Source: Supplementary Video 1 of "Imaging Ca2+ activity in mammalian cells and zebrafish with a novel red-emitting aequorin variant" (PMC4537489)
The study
The authors fuse the calcium-sensitive photoprotein aequorin to the red fluorescent protein tdTomato. They test the probe, Redquorin, in cultured cells and in zebrafish embryos.

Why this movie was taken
To try the probe in a living animal. Redquorin mRNA was injected at the one-cell stage; the dechorionated embryo was incubated with the cofactor coelenterazine (CLZ-f in the long recordings) and held in a 0.3% agarose chamber. Expression is mosaic and not targeted to a tissue. Left: transmitted light, refreshed only once per 60 luminescence images. Right: bioluminescence of the same field in false colour (RLU, scale 6 to 60, blue low, white high); light is emitted when the probe binds calcium, without excitation light. The printed clock runs 25:45 to 26:08, apparently hours:minutes post-fertilization, which fits about 10 s per frame. Scale bar probably 250 µm, as in the related figure.

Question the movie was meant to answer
Does calcium-dependent light emission change over time in an unstimulated embryo, and if so, when and where?

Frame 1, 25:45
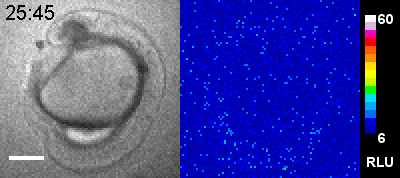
A living zebrafish embryo, about a day old by the clock, surrounds its large yolk, which the growing tissues draw on for food. Embryos of this age normally have a beating heart, segmented trunk muscle and young spinal circuits that can drive spontaneous contractions. Their cells keep cytosolic calcium near 100 nM by pumping it out of the cell and into the ER; channel opening lets it rise briefly to trigger contraction, secretion or signalling.

Redquorin reports those rises. Coelenterazine-charged aequorin binds calcium, oxidises its cofactor and passes much of the energy to tdTomato, which emits red light. Emission climbs steeply with calcium, so resting cells are nearly dark, and each molecule fires once before it must be recharged. With no stimulus given, any flare should come from the embryo's own activity.

At present the embryo appears to be at rest: most luminescence sits near the bottom of the scale as scattered single pixels, much of it probably photon and detector noise. A slightly denser scatter beside and below the yolk may be resting emission from probe-bearing tissue, but one frame cannot establish that. Because expression is mosaic, dark regions may lack charged probe rather than calcium activity, and signals too small or brief for a roughly 10 s frame could be missed.

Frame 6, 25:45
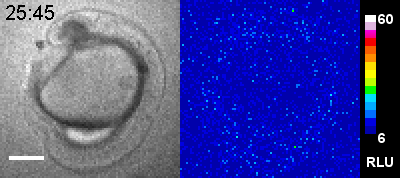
The embryo produced a calcium transient without any stimulus, then returned to rest. After about two quiet images, Redquorin emission rose abruptly along a continuous arc of tissue wrapping the yolk, probably trunk and tail. It weakened in the next roughly 10 s image and is back near background now. The weaker arc followed the same line but faded unevenly: the end beside the yolk's flank kept over half its light, while the opposite stretch kept about a quarter. Calcium therefore did not simply drain away evenly; a second, more local release within that exposure is possible.

Such a long stretch of axis active within one exposure suggests coordinated trunk muscle: spinal motor neurons would depolarise the fibres, ryanodine receptors would release calcium from the sarcoplasmic reticulum, and SERCA pumps would take it back up. This is inference, since spinal neurons, notochord or skin could contribute and contraction was not seen. Each exposure could merge several twitches and hide any spread along the body. Some dimming may reflect consumed probe; a later flare here would show that charged probe remains.

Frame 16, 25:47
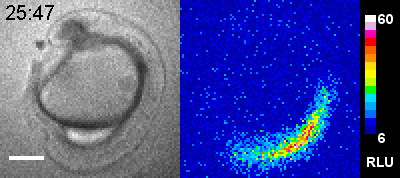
The embryo has fired a second spontaneous calcium transient along its axis after a rest of about 100 s, so its activity comes in discrete episodes. Redquorin emission stayed near background in the axis and then rose within a single exposure along a continuous arc beside the yolk, strongest mid-arc and fading toward both ends. Charged probe therefore remains in the axis, so consumption alone cannot explain the earlier dimming.

A small patch overlying the yolk, away from the arc, lit faintly in the two images just before the flare and then faded. It is well above noise and lasted about 20 s, so it is probably a local calcium rise, perhaps in skin or the yolk's own syncytial layer. One occurrence cannot link it to the flare.

The abrupt, extended rise again suits trunk muscle driven together by spinal motor neurons. In other work, embryos near this age coil spontaneously through electrically coupled spinal circuits; here a bout of coiling is a guess, since the transmitted-light image was not refreshed during the flare. The gradient along the arc could reflect stronger local calcium release, mosaic probe expression or tissue thickness, and the exposure hides any direction of spread.

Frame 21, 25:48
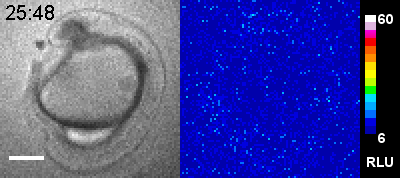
The embryo's second episode is a short bout of separate calcium releases, and its axis is now back at rest. If calcium were simply being cleared, Redquorin emission would only fall. Instead it dropped to a faint arc about 10 s after the peak, rebounded as a narrower arc in the following image, vanished, then returned once more as a weak, diffuse band before the present quiet image.

In muscle, SERCA pumps can lower calcium within a second or so, so this stop-and-start pattern over tens of seconds more likely reflects repeated bursts of spinal motor drive than slow pumping. That fits a bout of coiling, though neither the source tissue nor movement is resolved. The weaker later pulses could mean fewer twitches per exposure, fewer recruited cells or partial probe consumption. The last band's spread might come from the trunk bending during the exposure or from a different set of active cells.

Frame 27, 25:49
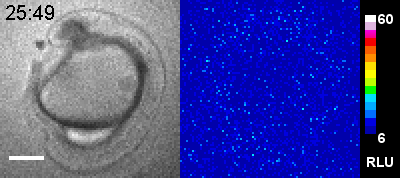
The embryo's body axis has released calcium twice more, about 30 s apart, and recovered fully after each. Redquorin lit a broad arc along the axis in one image, was at background for two images, lit the axis again in one image, and is quiet now. Each calcium rise therefore began and cleared within roughly one exposure, unlike the stuttering previous bout. This suits brief twitches, with SERCA refilling the muscle stores between them. In other work, spontaneous coiling slows to below about 0.1 Hz by 27 hours, so isolated events are plausible at this age.

The two releases differ along the axis: the first was fairly even, while the second was concentrated toward one end of the arc and faint at the other. Different muscle recruitment, or bending that stacked glowing tissue along the line of sight, could explain this. The second release was locally brighter, so substantial charged probe remains there and progressive depletion is a weaker explanation for the earlier dim pulses.

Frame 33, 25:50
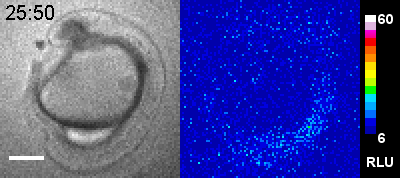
The embryo has fired another spontaneous calcium release along its body axis after about a minute of rest. Redquorin stayed at background through the pause, with no gradual rise beforehand, then emission appeared within one roughly 10 s exposure along the arc beside the yolk. A slow calcium leak should have built up over several images, so a triggered release fits better, probably spinal motor drive opening muscle calcium stores.

The rest periods have varied from about 20 s to a minute and a half, so the trigger does not look like a strict clock. In other work, the regular coiling of younger embryos, paced by electrically coupled spinal neurons, becomes sparser and relies more on chemical synapses around this age; irregular timing here would be compatible with that.

The release is compact and strongest partway along the arc but broader and more diffuse toward one end, perhaps because that part of the body moved or carries less probe. The rest of the embryo shows no comparable rise, although mosaic expression could hide one.

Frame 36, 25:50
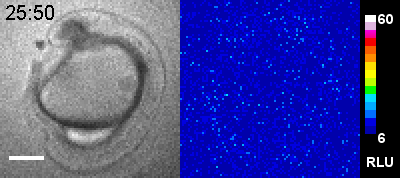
The embryo's axis cleared its calcium, released it again about 20 s later and is now back at rest, so the flare just described was the first of a pair. Redquorin emission was at background in the image between the two flares, which makes a second trigger more likely than one prolonged calcium rise. If this is trunk muscle, SERCA had time to refill its stores, and renewed spinal drive could empty them again.

The second release gave only slightly more light in total but was more concentrated. Along the middle of the arc it narrowed and lay about 4 pixels, or 30 µm, farther from the yolk if the scale bar is 250 µm; nearer the ends its distance changed little. The trunk may have bent or rolled, stacking glowing tissue along the line of sight, or different fibres may have fired; the transmitted-light image was not refreshed. Because aequorin responds steeply to calcium, a modestly higher peak or an extra twitch within the exposure could also brighten it. Charged probe clearly remains. The previous pair also ended with the more concentrated release, but two pairs cannot establish a pattern.

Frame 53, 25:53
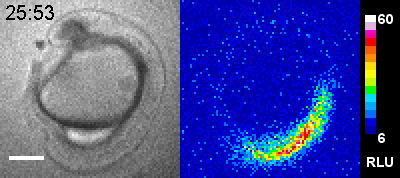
The embryo has fired another spontaneous calcium release after nearly three minutes with no clear flare, its longest pause so far. Redquorin stayed near background, with only faint extra scatter along the axis at times, too weak to count as an event. Emission then rose within one exposure along the arc beside the yolk, reaching the top of the scale mid-arc.

If this is muscle, SERCA should refill its stores within seconds, so the long pause more likely reflects how rarely the spinal circuit reached threshold than slow store recovery. This extends the irregular timing noted earlier. The strong flare, the brightest so far, also argues that probe depletion did not cause the silence.

The arc is sharp along its outer side but diffuse at one end, perhaps because that part swung during the exposure or carries less probe. The yolk interior stays dark, placing the source in embryonic tissue, but muscle, spinal cord and skin there remain unresolved.

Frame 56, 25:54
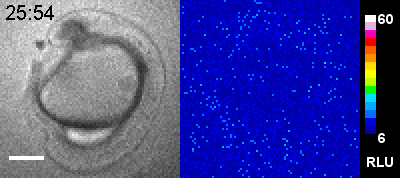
The embryo has again released calcium twice in close succession and is back at rest. Redquorin emission fell to background in the image after the strong flare, rose again along the arc about 20 s after it, and is gone now. This is the third pair spaced 20 to 30 s apart, so one episode may leave the spinal circuit briefly more excitable, though the sample is small. In other work, embryos of this age also make double coils, but those alternate sides within about a second and would merge in one exposure here.

The second release was weaker this time, so the earlier hint that pairs end more strongly does not hold. Fewer twitches or recruited fibres, or partial probe consumption, could explain the drop. Both releases followed nearly the same line, strongest mid-arc and diffuse at the same end, which suggests the same tissue fired and favours a stable probe or tissue distribution over chance swinging of the body.

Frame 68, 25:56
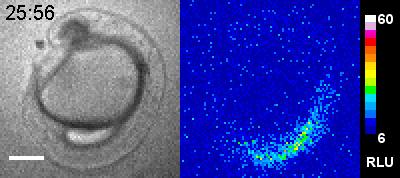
The embryo has fired another spontaneous calcium release along its body axis after roughly two quiet minutes. Redquorin again showed no gradual build-up. One tiny bright spot beside the yolk lasted a single image and could be a detector hit, so it is not good evidence of a precursor. The axis then lit within one exposure as a long arc, moderately bright and patchy, and thinning toward both ends.

The transmitted-light view has now been refreshed. It places the arc in the band of tissue between the yolk margin and the embryo's outer edge, which strengthens the assignment to trunk or tail, though muscle and spinal cord remain unresolved. The yolk has barely moved, while tissue on its opposite flank has shifted slightly. The body therefore changed posture modestly during these ten minutes or so, as twitching would allow, but one snapshot cannot link that to a particular flare.

The peak is lower than in the 25:53 flare, perhaps because fewer fibres or twitches contributed, or because that strong flare consumed some probe.

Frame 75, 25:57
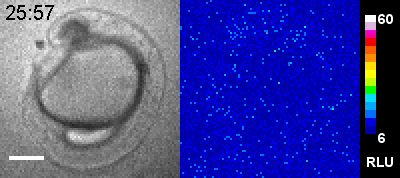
The embryo's axis cleared its calcium, rested for about 30 s, then fired a short bout in two pulses and is now back at rest. Redquorin emission rose within one exposure to a diffuse arc about 40 s after the last flare, fell to a faint band in the next roughly 10 s image, then strengthened again into a narrower arc, brightest at one spot partway along.

This pulse, dip and rebound resembles the stop-and-start bout at 25:47. If calcium were only being cleared, light would not climb again, so two bursts of spinal drive about 20 s apart are more likely. The faint band between them may hold one small twitch or the edge of either burst. A slow calcium leak is unlikely, since the signal appeared without build-up, fell, and later vanished within one image.

The two pulses gave similar total light, each about half of the preceding flare, but the first was spread toward one end and the second was concentrated mid-arc. Different fibres may have been recruited, or the body may have bent. Their 20 s spacing fits the earlier pairs, so clustering of releases is a recurring tendency rather than a fixed rule.

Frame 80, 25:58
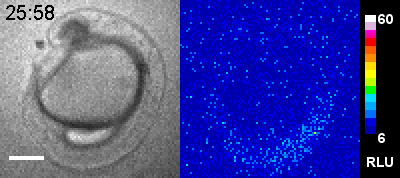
The embryo's axis has released calcium again after about 50 s at rest, but this release is weak. Redquorin stayed at background without a build-up, then rose within one exposure to a diffuse arc along the trunk or tail. It is low on the scale and somewhat denser along one stretch.

The signal still spans much of the axis, so the spinal circuit may have driven the usual length of muscle, but with fewer fibres or a single twitch. Because aequorin light falls steeply with calcium, a modestly smaller peak could dim it this much. The exposure may also have caught only the start of a burst; a brighter next image would support that.

Peaks have tended to fall since the 25:53 flare. Gradual consumption of charged probe could contribute, but earlier dim pulses were followed by bright ones, so weaker recruitment remains equally plausible.

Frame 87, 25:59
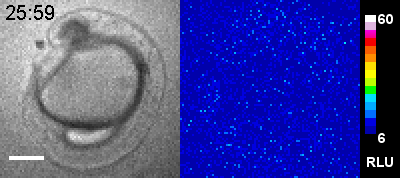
The embryo's axis has fired twice more and is again at rest, making a run of three releases roughly 30 s apart: weak, stronger, weak. The image after the weak release was at background, so that release was complete in itself and not the start of a burst split between exposures, as the last note allowed. After about two quiet images, Redquorin emission rose to a long, denser arc, cleared, then returned once as a faint, diffuse band.

The stronger second release shows that charged probe was available during the first, so fewer fibres or twitches explain that dim pulse better than depletion. All three releases follow nearly the same line along the trunk or tail, suggesting that spinal drive recruits the same muscle to varying degrees, though the source tissue is still unresolved.

A compact patch on the yolk's opposite flank lit together with the strongest release and was gone in the next image. It sits beside, and is distinct from, a fainter patch on that flank that glows in most quiet images. It is too strong for resting emission, so calcium probably rose there too, perhaps in another part of the tail or in nearby skin; a probe-bearing part bending into a new position could also contribute.

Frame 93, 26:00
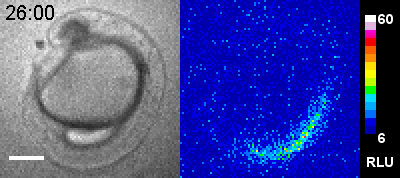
The embryo's axis has fired a moderate calcium release after about a minute at rest, so the weak pulses of the last run did not mark a system running down. Redquorin stayed at background without a build-up, then rose within one exposure to a continuous arc along the trunk or tail, brighter than the recent weak bands and somewhat brighter than the strongest release of that run. It still gave only about a third of the light of the 25:53 flare. The partial recovery favours variable drive or the number of twitches per exposure as the main cause of the weak bands, but some probe consumption since 25:53 remains possible.

The brightest tissue forms a narrow ridge partway along the arc, while one end is broader and more diffuse, much as in the 25:53 flare. Such a recurring profile suggests that the same probe-bearing tissue is driven each time. If it is muscle, spinal motor neurons probably activate many segments together. In other work, slow muscle fibres of young zebrafish are also electrically coupled (PMC4644285), which could help even out activation locally, but this exposure is too long to show any spread.

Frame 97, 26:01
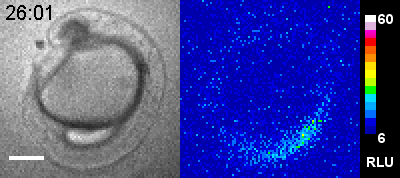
The embryo's axis cleared its calcium within one exposure of the strong flare, rested for three images, and has now released calcium again about 40 s after that flare. Redquorin emission showed no build-up during the rest. The new arc is dimmer, but its brightest stretch lies almost where it did before, so the same part of the trunk or tail seems to respond most strongly. A fixed patch of probe-rich or thicker tissue could also produce that.

The two ends changed more. One end emitted less, while the other became diffuse and spread farther around the yolk. If this is muscle, spinal drive may have recruited fewer fibres at the weaker end. Bending during the exposure might have smeared light at the other, but the transmitted-light image was not refreshed.

The gap is longer than the earlier 20 to 30 s pairs, which again argues against a fixed interval. The lower peak could reflect fewer twitches, or some probe consumed by the previous flare.

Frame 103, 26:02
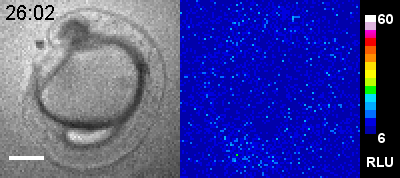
The embryo's axis cleared the last release within one exposure, rested for about 30 s, then fired one of its strongest bouts in recent minutes and is back near background. Redquorin emission rose over two consecutive images, first as a thin, moderately bright arc, then as a much brighter, broader one, approaching the top of the scale partway along.

If this is trunk muscle, the first image may hold one or a few twitches and the second a stronger volley of spinal drive; a single burst split unevenly between exposures would look the same. The broadening may mean more fibres were recruited, though movement or scattered light from a brighter source could also widen the arc. The recovery from near-peak to background within about 10 s suits SERCA uptake once drive stops.

This flare makes probe consumption a poor explanation for the previous dimmer release. Two successive gaps near 40 s hint at a temporary rhythm, but earlier gaps were irregular.

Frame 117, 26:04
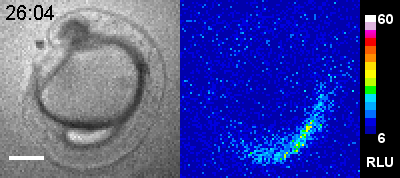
The embryo's axis has fired another spontaneous calcium release after about 2 min 20 s with no clear flare, so the 40 s rhythm suggested in the last note did not persist. Redquorin stayed at background through the rest, with no gradual build-up, then emission rose within one exposure along the usual arc of trunk or tail.

The peak is only mid-scale, well below the previous bout, despite the longer rest. If recovery of muscle stores or spinal excitability set the size of each release, a long pause should favour a strong one, so the number of twitches or fibres recruited probably matters more. Some probe consumption by the last strong flare could also contribute.

The brightest tissue again forms a narrow ridge partway along the arc, while one end is broad and diffuse. This recurring profile supports repeated activation of the same tissue, although uneven probe or tissue thickness may shape it, and bending during the exposure could widen that end.

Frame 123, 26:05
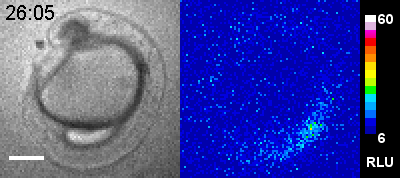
The embryo's axis cleared its calcium within one exposure, rested for about 50 s, then released calcium again, more weakly. Redquorin stayed at background through the five quiet images with no build-up, then emission rose in one exposure along the usual trunk or tail arc.

The dimming was uneven. The brightest spot sits almost exactly where it did in the last flare, but the adjoining stretch of the former ridge and the diffuse end lost much more light. Fewer twitches across the whole axis should dim it more evenly, so spinal drive may have reached fewer muscle fibres along part of the body. Slight bending, or probe used up locally by the previous flare, could also produce this, and the transmitted-light image was not refreshed.

The persistent hot spot fits a fixed patch of probe-rich or thicker tissue as well as stronger local calcium release. A later flare that brightens the faded stretch would argue against depletion there.

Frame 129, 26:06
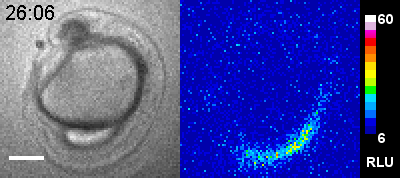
The embryo's axis has fired a well-defined calcium release after about 40 s at rest. It is brighter than the last one, though no stronger overall than the 26:04 flare and far below the 26:01 bout. The previous weak release did not clear at once: Redquorin emission lingered one more image as a faint arc, probably a last twitch or the end of a burst split between exposures, since SERCA should clear muscle calcium within seconds. Four background images followed with no build-up, then the arc lit within one exposure.

The stretch that had faded is now the brightest, which was the test I proposed: local probe depletion there becomes unlikely. The former hot spot is dimmer than before, so the peak has moved along the axis and a fixed probe-rich patch cannot alone set the profile. The far end of the arc also lies about 5 pixels farther from the yolk than in the 26:04 flare, roughly 35 µm if the scale bar is 250 µm. Spinal drive recruiting more muscle fibres along this part of the axis would fit, as would a changed bend.

The transmitted-light image, refreshed just before the flare, shows modest shifts in the tissue outlines around a nearly stationary yolk. The body has therefore changed posture since the last refresh, but this cannot be tied to one release.

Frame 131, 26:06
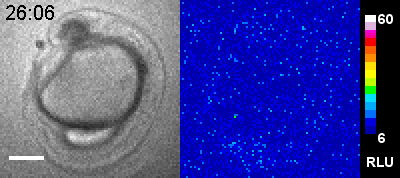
The embryo's axis has ended its bout in two steps over about 20 s and is now essentially at rest. Redquorin emission first collapsed to a faint, patchy band, then fell to near background.

The faint band was not simply a dimmer copy of the flare. Light persisted mainly along the yolk's flank, while the diffuse opposite end and much of the bright ridge lost nearly all theirs. Uniform calcium clearance should have preserved the profile, so a last, weaker volley of spinal drive recruiting only part of the trunk or tail muscle seems more likely. A slight bend, or steep aequorin dimming with only the strongest residual calcium still visible, could also contribute. The latter fits less well because the band does not centre on the former peak.

A sparse scatter remains near the diffuse end. It is weak, but brighter than this spot has been in any earlier quiet image, so it is probably a small real emission: a minor local release or calcium still clearing there. A similar trace followed the 26:01 bout. Neither approaches a flare.

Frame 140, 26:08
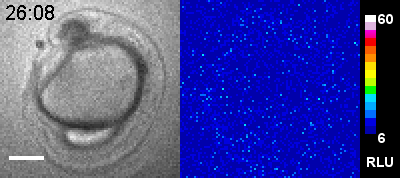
The embryo's axis released calcium once more, weakly, about a minute after its last bout, and has since been at rest for roughly 40 s. Redquorin stayed at background without a build-up, then rose in one exposure to a faint arc at 26:07 and cleared by the next image. Light was densest beside the yolk's flank and sparse elsewhere, much as in the faint band that ended the previous bout. If this is muscle, spinal drive probably recruited only part of the trunk or tail, or a single small twitch. Total light was about a tenth of the 25:53 flare, and one weak pulse cannot tell weak drive from reduced charged probe. The closing rest is well within earlier pauses, so it does not show that the activity is ending.

A faint, denser scatter recurs on the yolk's opposite flank. It stays in one place through most quiet images, so it is probably real resting emission from a probe-rich patch or from small transients averaged within each exposure.

Over these 23 minutes, the unstimulated embryo has alternated between near-resting calcium and about 21 brief, irregular releases along the trunk or tail. Intermittent spinal drive to muscle remains the most likely cause, although without tissue-specific probe expression or simultaneous movement images, the source cells are unproven.

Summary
Resting cells keep cytosolic calcium low; charged Redquorin emits light when calcium rises. In this day-old, unstimulated embryo, quiet periods were broken by about 21 brief flares along an arc of trunk or tail beside the yolk, roughly 0.015 per second. In other work, agarose-held embryos of 24–28 hours gave about 0.02 per second in long recordings (PMC6862566). Flares began within the first minute and recurred around 25:47–25:50, 25:53–25:54, 25:56–26:01 and 26:04–26:07, with rests of about 10 s to nearly 3 min. Most rose and cleared within one or two roughly 10 s exposures; a few bouts dipped and rebounded over 30 s. The strongest were at 25:45, 25:47, 25:53 and 26:01; those at 26:00, 26:04 and 26:06 gave about a third of the 25:53 light, and the last, at 26:07, about a tenth. Trunk muscle driven by spinal motor neurons is the likeliest source: drive would release calcium from the sarcoplasmic reticulum and SERCA would recover it. The strong 26:01 flare shows that charged probe remained, though some consumption is possible. Refreshed transmitted-light images show modest posture changes around a nearly still yolk, but movement cannot be matched to individual flares.

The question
Yes: calcium-dependent emission changes over time without stimulation, as irregular, discrete flares. The movie answers "whether" and "when" clearly, at about 10 s resolution, by the contrast between quiet images (such as the first at 25:45 and the last at 26:08) and flares (such as 25:47, 25:53 and 26:01). It answers "where" only partly. The arc lies in embryonic tissue between yolk and outer edge, probably trunk or tail, but muscle, spinal cord, notochord and skin are unresolved. In related embryos, GFP-aequorin transients matched trunk contractions in frequency and were abolished by tricaine, which blocks neural drive (PMC6862566); that supports muscle here without proving it. Mosaic expression means dark regions may be unreported, and infrequent transmitted-light images leave the link to contraction untested.

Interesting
Releases often cluster 20–40 s apart, then stop for minutes, without consistent build-up. Spinal excitability may stay raised after an episode. Confidence is low to moderate, given few events. Longer recordings of many embryos, with tricaine or tetrodotoxin to silence neurons, would test it.

Release strength along the axis is not fixed. At 26:05 part of the bright ridge dimmed more than its hot spot; at 26:06 that part became the brightest while the hot spot dimmed; at 26:07 light was densest beside the yolk's flank. Spinal drive may recruit different amounts of muscle. Confidence is moderate that the profile changed, low on the cause, because bending could do this. Muscle-targeted probe, faster imaging and simultaneous transmitted light would separate these.

Elsewhere, signals are few. Quiet images together show faint glow from tissue around a dark yolk, brightest in one fixed patch on the yolk's opposite flank. Isolated patches lit over the yolk at 25:47 and beside the fixed patch during the 25:58 flare. The fixed patch could be probe-rich tissue or small transients, such as heartbeats, averaged within each exposure; confidence is low. Faster imaging with a cardiac-targeted probe, and a calcium-saturating lysis step at the end to measure remaining probe, would distinguish these.

